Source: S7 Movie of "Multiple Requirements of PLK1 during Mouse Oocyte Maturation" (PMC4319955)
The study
The authors culture mouse oocytes, which divide without centrioles, block PLK1 with the small-molecule inhibitor BI2536 at chosen times, and follow meiosis by live confocal imaging.

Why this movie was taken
To test PLK1 late in meiosis I. Oocytes matured for 6 h, were held at late metaphase I for 4 h with the proteasome inhibitor MG132, then washed out and given DMSO (control, top left) or 100 nM BI2536 (the other three panels: three different oocytes, same treatment). Green is securin-EGFP, a substrate of the APC/C whose signal falls as it is degraded; red is H2B-mCherry (chromosomes); the grey image appears to be transmitted light. The clock shows time after MG132 washout (hh:mm), 00:30 to 12:00, about 10 min per frame judging from the frame count. Scale bar given as 20 µm in the movie caption, but 30 µm in the related figure, so its size is uncertain.

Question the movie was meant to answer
After release from the MG132 arrest, what happens to the securin signal, the chromosomes and the cell's shape over time, and does this differ between control and BI2536-treated oocytes?

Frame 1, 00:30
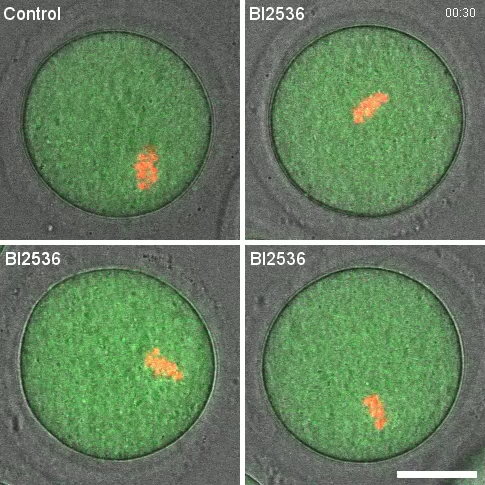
Each mouse oocyte is poised at late metaphase I, with its homologous chromosome pairs still joined and its separase still restrained. Securin-EGFP fills the cytoplasm of all four cells, and the H2B-mCherry chromosomes form one compact, plate-like group. No oocyte shows a polar body or a furrow, so 30 min after MG132 washout none has visibly divided. The plates lie off-centre to differing degrees, the least so in the first BI2536 oocyte. Spindles are unlabelled, but each presumably lies across its plate, built from acentriolar organizing centres.

Normally, once the chromosomes are correctly attached, APC/C with its activator Cdc20 ubiquitinates securin and cyclin B1 for the proteasome. Freed separase then cuts cohesin along the chromosome arms, homologues part, and the spindle's position near the cortex makes the division highly unequal, yielding a small polar body. MG132 blocked the proteasome step; its removal should let degradation proceed.

Because PLK1 is inhibited only after the spindle has formed, the experiment asks whether the kinase is still needed for APC/C activation, homologue separation or cytokinesis. Falling securin would report APC/C activity, though not separase cleavage itself. Initial brightness differs somewhat between cells, probably from unequal expression, so each oocyte is best compared with its own start.

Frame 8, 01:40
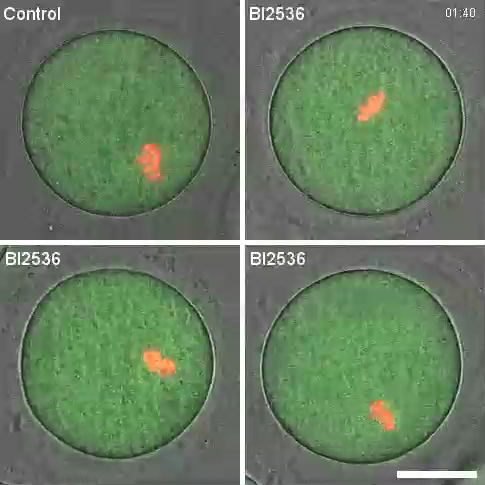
All four oocytes remain in metaphase I 100 min after washout: every H2B-mCherry group is still a single mass, and no cell has furrowed or begun a polar body. Securin-EGFP still fills each cytoplasm, but destruction is probably beginning. The lower-left BI2536 oocyte has lost roughly a fifth of its starting signal after a steady first half hour, whereas the control and the other two have lost a tenth or less. With most securin still present, separase is probably still largely restrained and the homologues still joined.

The lag in the control shows that release from MG132 is not immediately followed by anaphase. The drug may take time to leave, or securin and cyclin B1 built up during the arrest may take time to clear; the movie cannot separate these. Since a BI2536 oocyte is the first to dim, the lag cannot be blamed on PLK1 loss.

The plates in the BI2536 oocytes look somewhat shorter and more compact, most clearly in the lower-left cell. That could reflect altered spindle forces or chromosome compaction, but the plate also changes outline between time points, so rotation through the optical section could contribute.

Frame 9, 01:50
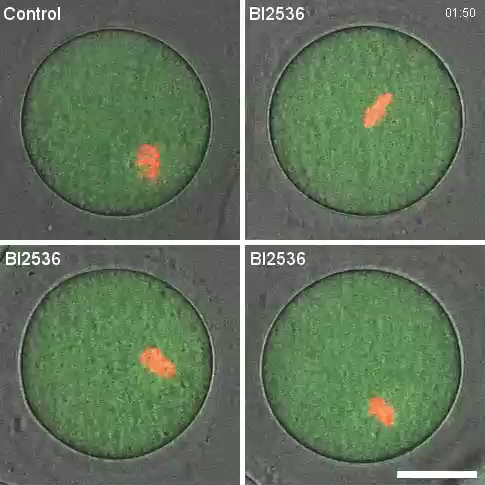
Securin is now falling in all four oocytes while each is still in metaphase I. Compared with the start, roughly three quarters of the securin-EGFP remains in the control, two thirds in the lower-left BI2536 oocyte and about four fifths in the other two. The size of the latest step is uncertain because image texture changes, but its direction is the same in every cell, so APC/C-Cdc20 and the recovering proteasome are probably both working. The lower-left BI2536 oocyte leads, so PLK1 inhibition is not delaying the start of degradation in every cell.

Each oocyte keeps its H2B-mCherry chromosomes in one group, with no separating homologue sets, furrow or polar body, as expected while enough securin or cyclin B1 remains to restrain separase. The chromosome groups shift and change outline a little. The first BI2536 oocyte's plate is now longer and smoother, which weakens the earlier suggestion that PLK1 inhibition had compacted the plates; small spindle movements or tilting through the optical section probably explain much of that variation. The control's group shows gaps between chromosomes, as it did before, so this looser packing does not by itself indicate anaphase.

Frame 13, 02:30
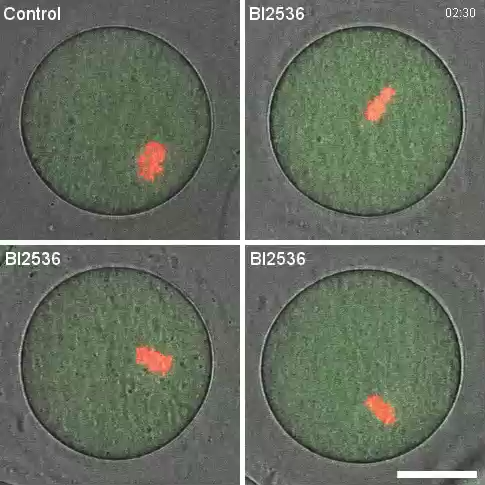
Securin is being destroyed quickly in all four oocytes, BI2536-treated ones included. About 30% of the starting securin-EGFP remains in the lower-left BI2536 oocyte, about 40% in both the control and the lower-right BI2536 oocyte, and nearly 60% in the upper-right one. Only that last cell clearly lags the control. The H2B-mCherry signal shows no matching loss, and the fall has steepened after a plateau, so bleaching is an unlikely explanation. APC/C-Cdc20 and the recovered proteasome are probably working together again.

PLK1 inhibition at this late stage therefore does not prevent securin loss, although it may slow it in some cells. That need not mean PLK1 is dispensable for switching on the APC/C: MG132 blocks the proteasome, not ubiquitination, so the APC/C may already have been active when BI2536 was added.

Every oocyte still keeps its chromosomes in one mass, without a furrow. The control's group looks broader and the lower-left plate has tilted, but neither has split. Enough securin or cyclin B1 probably remains to restrain separase, or cohesin cleavage has yet to follow.

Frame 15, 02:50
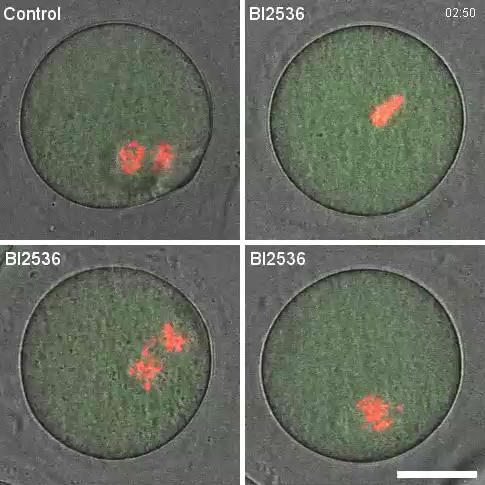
Anaphase I has begun in the control and in both lower BI2536 oocytes, so enough separase has probably been freed to cut arm cohesin and let homologues part. In these three cells the chromosomes parted once securin-EGFP had fallen to roughly 30-40% of its start. The control goes from one H2B-mCherry mass to two well-separated groups within ten minutes. A broad arc of its cortex flattens and indents by a few micrometres beside the spindle region, probably the start of the asymmetric furrow that makes a polar body.

The BI2536 oocytes separate their chromosomes less cleanly. The lower-left cell loosened first, by 02:40, yet at 02:50 its two ragged masses still have chromosomes strung between them. The lower-right plate has only just broken up, with stragglers. Late PLK1 inhibition thus does not block anaphase onset, but may leave some homologues linked or poorly gathered. It has not obviously weakened the pull, since the lower-left masses are already at least as far apart in view as the control's. Neither cell has deformed its cortex like the control.

The upper-right BI2536 oocyte keeps a compact plate and the most securin-EGFP, about half its start, consistent with securin loss setting anaphase timing.

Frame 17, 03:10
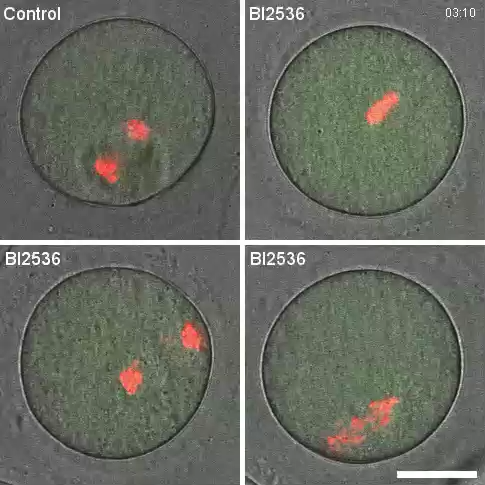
Anaphase I is progressing, with the spindles probably elongating to carry the homologue sets apart. The control's sets stay distinct and tighten, but their axis turns so much between frames that each set cannot be followed with certainty. The cortical indentation fades, while dark curved contours appear around the set nearer the surface. A polar body may therefore be forming partly above or below the section, though none is yet visible at the oocyte's edge.

The lower-left BI2536 oocyte gathers its ragged chromosomes into two compact masses, one against the cortex, while the trailing chromosomes largely clear by 03:10. Its masses now lie about half as far apart again as the control's in this view. In other vertebrate cells, inhibiting Polo-like kinase at anaphase onset blocks spindle elongation (PMC1853238); that does not seem to happen here. In the lower-right cell, chromosomes scatter into a long band reaching the cortex without a clean gap, perhaps through persistent links or slow poleward gathering. Neither cell furrows, but it is too early to call cytokinesis failed.

Securin-EGFP keeps falling in the upper-right BI2536 oocyte, to about 40% of its start, near the level at which the others split. Its plate remains intact, so separase is probably still held by remaining securin or by cyclin B1-CDK1.

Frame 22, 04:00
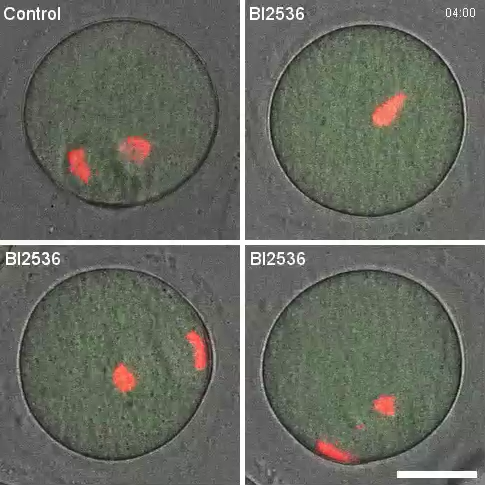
Late PLK1 inhibition still lets anaphase sort most chromosomes, but neither separated BI2536 oocyte has converted that into a visible furrow. The lower-right cell resolves its scattered band into two masses by 03:30; trailing H2B-mCherry thins until one small fragment remains between them. Its segregation was slow and untidy rather than lastingly blocked, perhaps because a few links persisted. In both lower cells the outer set spreads flat beneath the cortex, as also happens in an untreated oocyte of this study, so the flattening is not itself a PLK1 defect. In mouse oocytes, falling CDK1 activity after anaphase onset drives actin that pushes the spindle into the cortex (PMC6168559); that step probably survives here.

More than an hour after anaphase onset, the missing furrow points toward a cytokinesis defect. Elsewhere, PLK1 inhibitors given to mouse oocytes in late metaphase I prevented Cdc42 recruitment and the cortical actin cap and blocked polar body extrusion (PMC9993042), and in human cells PLK1 recruits Ect2 to activate RhoA at the furrow (PMC2680334). Either step may be lost here. The control's outer set becomes a compact bar, with shadowed contours around it. A polar body lying outside the section is possible but unconfirmed.

The upper-right plate tapers without splitting; its securin-EGFP has nearly levelled off at a little over a third of its start.

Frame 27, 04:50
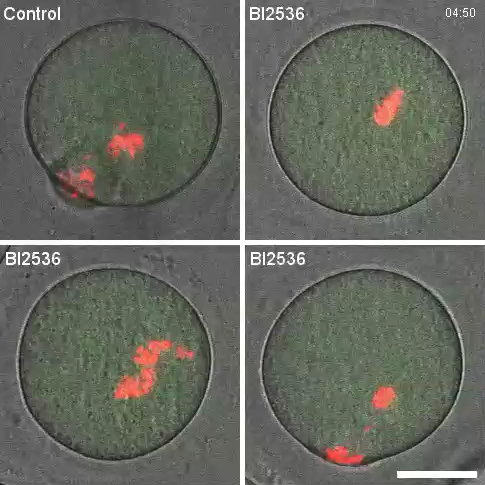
The control and lower-left BI2536 oocytes are leaving anaphase, and the difference between them now points to failed cytokinesis. In the control, both H2B-mCherry sets loosen into rings and clumps from 04:10. The outer set then scatters within the shadowed contours and by 04:50 lies in a small bulge projecting past the oocyte's outline. This strengthens the case for a polar body that was partly out of section, though its separating membrane is not resolved.

In the lower-left BI2536 oocyte, the outer set holds at the cortex until about 04:20, breaks into clumps, then travels inward and meets the inner set by 04:50. The cortex above it was at most slightly angular and shows no furrow. No membrane kept the two sets apart, so anaphase's separation is being undone. Probably CDK1 activity is rising again and a meiosis II spindle is gathering both sets in the shared cytoplasm.

The lower-right oocyte keeps its sets apart, with a shallow cortical bulge over the outer one but no closing furrow. The upper-right plate remains unsplit even though its securin-EGFP is now about 30% of its start, as low as in the other three when their homologues parted. Securin loss alone is therefore not enough there; cyclin B1-CDK1, which can restrain separase on its own in mouse oocytes (PMC12017502), may still be high.

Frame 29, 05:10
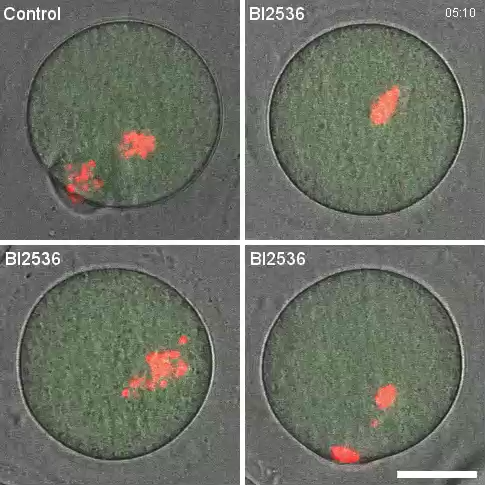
The lower-left BI2536 oocyte has gathered its two homologue sets into one irregular H2B-mCherry cluster, with a few chromosomes straying at either end. With no partition in the way, a shared meiosis II spindle is probably capturing both sets. The loose ends suggest that alignment is still under way, and the movie cannot show how thoroughly the two sets have mixed. Losing the division therefore costs this egg the halving of chromosome number that anaphase had begun.

The control's inner set briefly trails chromosomes toward the polar body at 05:00, then rounds into one clump by 05:10, as expected if a meiosis II spindle is assembling. Its outer set stays scattered in the bulge, now marked by a sharper notch at one edge, which further supports a polar body.

In the lower-right oocyte the cortical set contracts from a flat strip into a shorter mass, but no furrow closes and a fragment still lags between the sets. The upper-right plate is unchanged. Securin-EGFP in the control and lower-left cytoplasm rises from a little over 20% to about 30% of its start, more than in the other two cells. Securin is possibly returning, but the step coincides with a change in image texture, so it is not yet firm.

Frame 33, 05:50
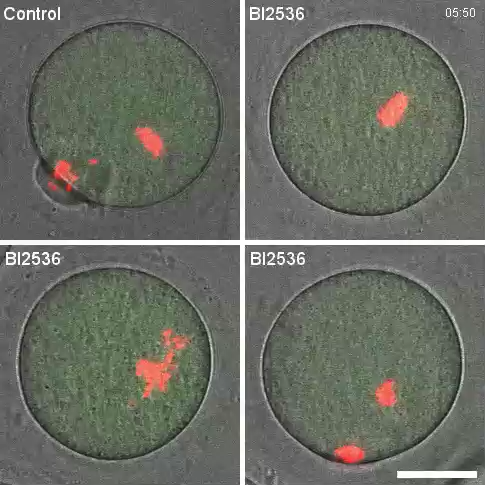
The control is completing the passage from meiosis I to meiosis II: its retained chromosomes tighten from a rough clump into a smooth bar by 05:50, as expected for a metaphase II plate on a new bipolar spindle. Its polar body now stands out as a rounded lobe with a clear boundary against the oocyte. The discarded chromosomes gather around that boundary, where the two cells probably overlap in this view. One small H2B-mCherry piece stays apart, between polar body and plate, from about 05:40. It could be a lagging chromosome in the egg or part of the polar body seen through it.

The lower-left BI2536 oocyte does not yet align its chromosomes. One group stretches back toward the cortex, joined to the main mass by a thin H2B-mCherry strand. PLK1 inhibition probably weakens meiosis II spindle assembly or kinetochore attachment, though the undivided chromosome load could also hinder alignment.

In the lower-right oocyte, the lagging fragment joins the inner set by about 05:40, while the cortical bulge stays shallow without pinching off, further supporting failed cytokinesis. The upper-right plate still has not split, and its securin-EGFP stays low, at about 30% of its start. In the control and lower-left cells the higher securin signal persists, supporting resynthesis.

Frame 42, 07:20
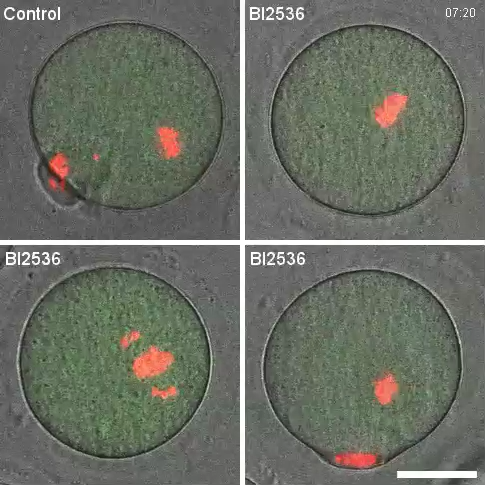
The control settles into meiosis II, while the lower-left BI2536 oocyte organizes its undivided chromosomes into what is probably one bipolar spindle. Its H2B-mCherry chromosomes form a central mass by 06:10, with a smaller group on either side. All three then turn together, the outer groups lying roughly across the plate's axis, as expected for chromosomes stranded near opposite poles. Most congress, but some fail, perhaps because PLK1-dependent kinetochore attachment is weak. Securin-EGFP has recovered to about a third of its start in both this cell and the control, consistent with resynthesis as APC/C activity falls. It stays lower in the other two BI2536 oocytes.

The lower-right oocyte's cortical bulge grows and its shoulders become distinct, while the chromosomes beneath it flatten into a strip. Chromatin near the cortex normally triggers local actin remodelling in mouse eggs. Establishing that actin cap in meiosis I needs PLK1, but a cap already established resists PLK1 inhibitors (PMC9993042), so a cap may have formed here during the metaphase hold. The shoulders do not close, so protrusion occurs without cytokinesis.

The control's plate drifts away from the now sharply bounded polar body and broadens. The upper-right plate remains unsplit despite low securin.

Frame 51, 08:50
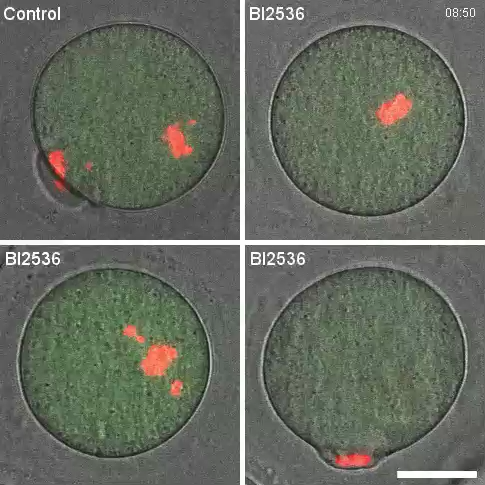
The control and the lower-left BI2536 oocyte hold in a meiosis II-like state. In vertebrate eggs, Emi2 restrains APC/C there (PMC11811201), letting securin accumulate. The partly recovered securin-EGFP of both cells fits this, while the other two BI2536 oocytes stay low. The lower-left cell's central chromosomes stay together while the two outer groups shift and tighten but never join them for good: one approaches the mass at 07:30, then moves away again. Chromosomes this persistently stranded suggest weak kinetochore attachment or error correction, as expected if PLK1 is inhibited, though the doubled load could contribute.

The control's plate is imperfect too, with a chromosome projecting from it since about 08:20, so slight misalignment is not unique to BI2536. Its polar body flattens into a broader cap.

In the lower-right oocyte, the inner set shrinks steadily and is gone by 08:50, probably drifting out of the optical section, since no diffuse nucleus replaces it. The cortical bulge's shoulders sharpen around the outer set, but no closure is visible. The upper-right plate remains unsplit.

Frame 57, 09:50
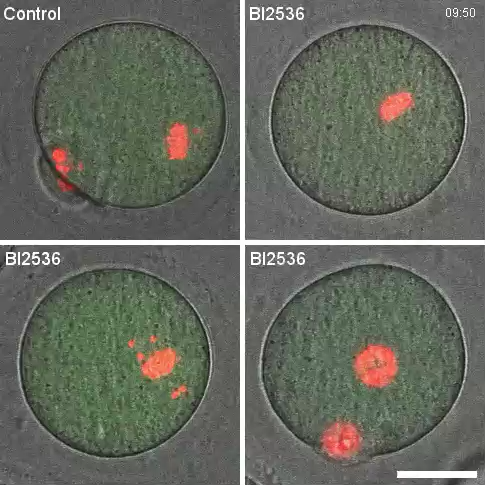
The lower-right BI2536 oocyte is leaving M phase and rebuilding nuclei. Its cortical chromosomes, a flat strip at 08:50, round up from 09:10 and swell into a softly outlined sphere. The inner set reappears as a second sphere, supporting my view that it had left the section; its brightening is therefore partly a return to focus. Both have darker pockets by 09:50, possibly nucleoli. CDK1 activity has probably fallen too low to sustain meiosis II; excessive CDK1 loss at this transition puts mouse oocytes into the same nucleus-forming state (PMC4418673). Its securin-EGFP never recovered, which fits a cell that failed to rebuild APC/C substrates. Yet its cortical set stayed condensed for about six hours after anaphase, so this was no direct slip into interphase. Losing PLK1's support of chromosome condensation could also contribute.

The bulge's shoulders soften as the cortical chromatin swells, as expected if a new envelope cuts its signal to cortical actin. Two nucleus-like bodies without a visible partition strongly support failed cytokinesis.

The lower-left oocyte stays condensed: its upper stragglers merge with the main mass by 09:20, then small pieces reappear, suggesting unstable attachment. The control's plate straightens, with one small outlier, while its polar-body chromatin breaks into clumps. The upper-right plate remains unsplit.

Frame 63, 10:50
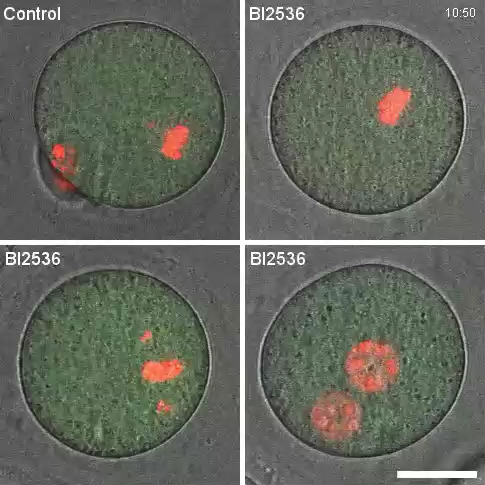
The lower-right BI2536 oocyte is now well into an interphase-like state. Both nuclei swell steadily, to roughly a fifth wider, as expected when intact envelopes import protein. H2B-mCherry thins as it spreads through the larger volume and leaves dense clumps around darker, nucleolus-like pockets. The cortical nucleus leaves the cortex by about 10:20 and nears its partner by 10:50, while the bulge above it flattens away. In fertilized mouse eggs the male pronucleus is likewise driven inward as its cone flattens, helped by actin, and dynein on microtubules then carries both pronuclei on (PMC7864974); similar transport is likely here. This free movement shows that the nuclei share one cytoplasm, so cytokinesis failed.

The lower-left oocyte instead stays condensed and refines its meiosis II-like arrangement: its main mass narrows into a bar, and the scattered pieces collect into one small group on each side. Most chromosomes can therefore still congress, while a persistent few do not.

The control's plate tilts, with its polar body retained. The upper-right plate turns slightly but remains unsplit.

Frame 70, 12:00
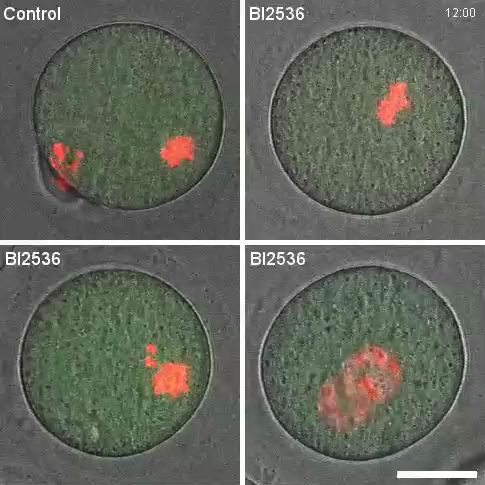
The lower-right BI2536 oocyte has brought its two nuclei together near the cell centre. They touch by about 11:10, press together by 11:40, and at 12:00 share one elongated outline, with H2B-mCherry thinner as chromatin probably continues to decondense. Overlap could mimic fusion; mouse pronuclei normally meet without fusing. Their contact confirms a shared cytoplasm.

The lower-left oocyte remains condensed. Its bar broadens into a squarish mass, its lower group is lost to view by 11:50, probably joining that mass, and the upper group moves closer and splits in two. Late congression or spindle tilt could explain this; the control's plate also rounds up, its polar body intact.

The upper-right plate has thickened and at 12:00 is notched and lobed, but it never splits, although only about a quarter of its starting securin-EGFP remains. Separase may have stayed inactive, perhaps held by cyclin B1-CDK1, or cohesin may have resisted cleavage. Across these three oocytes, late PLK1 inhibition spares securin loss, permits homologue separation in two, and leaves all without a polar body, though only the two that reached anaphase test cytokinesis. Later fates diverge, so PLK1 loss alone does not dictate them.

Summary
Mouse oocytes leave meiosis I when APC/C-driven proteolysis removes securin and cyclin B1. Freed separase then cuts arm cohesin, and an eccentric furrow expels one homologue set as a polar body. After MG132 washout, securin-EGFP began falling in all four oocytes by 01:50, and about 30-60% remained at 02:30, while every plate was still intact. The control separated its homologues at 02:50, showed a polar-body bulge by 04:50, and formed a plate consistent with metaphase II by 05:50 as its securin recovered to about a third of the start.

Two BI2536 oocytes lost securin as fast as the control and separated their chromosomes untidily from about 02:40-02:50, but neither completed division. In the lower-left cell, the sets came back together at 04:50, and most chromosomes later gathered into one condensed mass with stragglers while securin partly returned. The lower-right cell raised a cortical bulge that never pinched off, then rebuilt two nuclei from about 09:10, which met by 11:10. The upper-right cell lost securin more slowly and never split its plate. PLK1 therefore appears most necessary here for completing cytokinesis. This agrees with other work, where PLK1 inhibitors in late metaphase I left anaphase timing intact but blocked the cortical actin cap and polar body (PMC9993042).

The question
The movie answers partly. Securin falls in the control and all three BI2536 oocytes (compare 00:30 with 02:50 and 04:50), so late PLK1 inhibition does not prevent its degradation. Half is gone by about 02:05 in the lower-left cell, 02:20-02:25 in the control and lower-right cell, and 02:50 in the upper-right. In another movie of this study, BI2536 added at metaphase I without an MG132 hold slowed securin loss far more, so the hold probably let the APC/C become active first. Homologues part in the control and two BI2536 oocytes (02:50 to 04:50), but the upper-right plate remains intact at 12:00. Only the control makes a polar body (04:50, 08:50); the BI2536 oocytes stay round or bulge temporarily. The cytokinesis difference is clear, and most direct where chromosomes or nuclei reunite. One control, three variable treated cells, transmitted light in one plane and no direct separase readout prevent firm conclusions about rates or anaphase efficiency.

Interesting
1. The upper-right oocyte reached the securin level at which the others split (30-40% of start) by about 03:10-04:50, yet its homologues never visibly separated. Separase may have stayed inhibited by cyclin B1-CDK1, which can hold it without securin (PMC12017502), or cohesin may have resisted cleavage. The uncoupling is fairly certain, its cause is not. A separase cleavage sensor, cyclin B1 reporter and REC8 staining would distinguish these.

2. The two undivided oocytes diverged: one, like the control, kept condensed chromosomes and regained securin; the other never regained it and formed nuclei after about six hours. CDK1 reactivation or Emi2 accumulation may have differed, and weaker PLK1-dependent condensation could add to it. The divergence is clear, but one cell per fate could reflect ordinary variation. More oocytes with a CDK1 sensor, lamin staining and Emi2 measurement would test it.

3. The lower-right cortex bulged over its chromosomes, with sharp shoulders at 08:50, then flattened as nuclei formed and the cortical nucleus moved inward, much as a fertilization cone flattens behind the male pronucleus (PMC7864974). An actin cap established before BI2536 was added may persist without PLK1 while RhoA-dependent closure fails. The bulge's reversal is certain, the mechanism a moderate guess. Imaging active RhoA, active Cdc42, Ect2, myosin II and actin, with Ran or Arp2/3 inhibition, would separate protrusion from constriction.

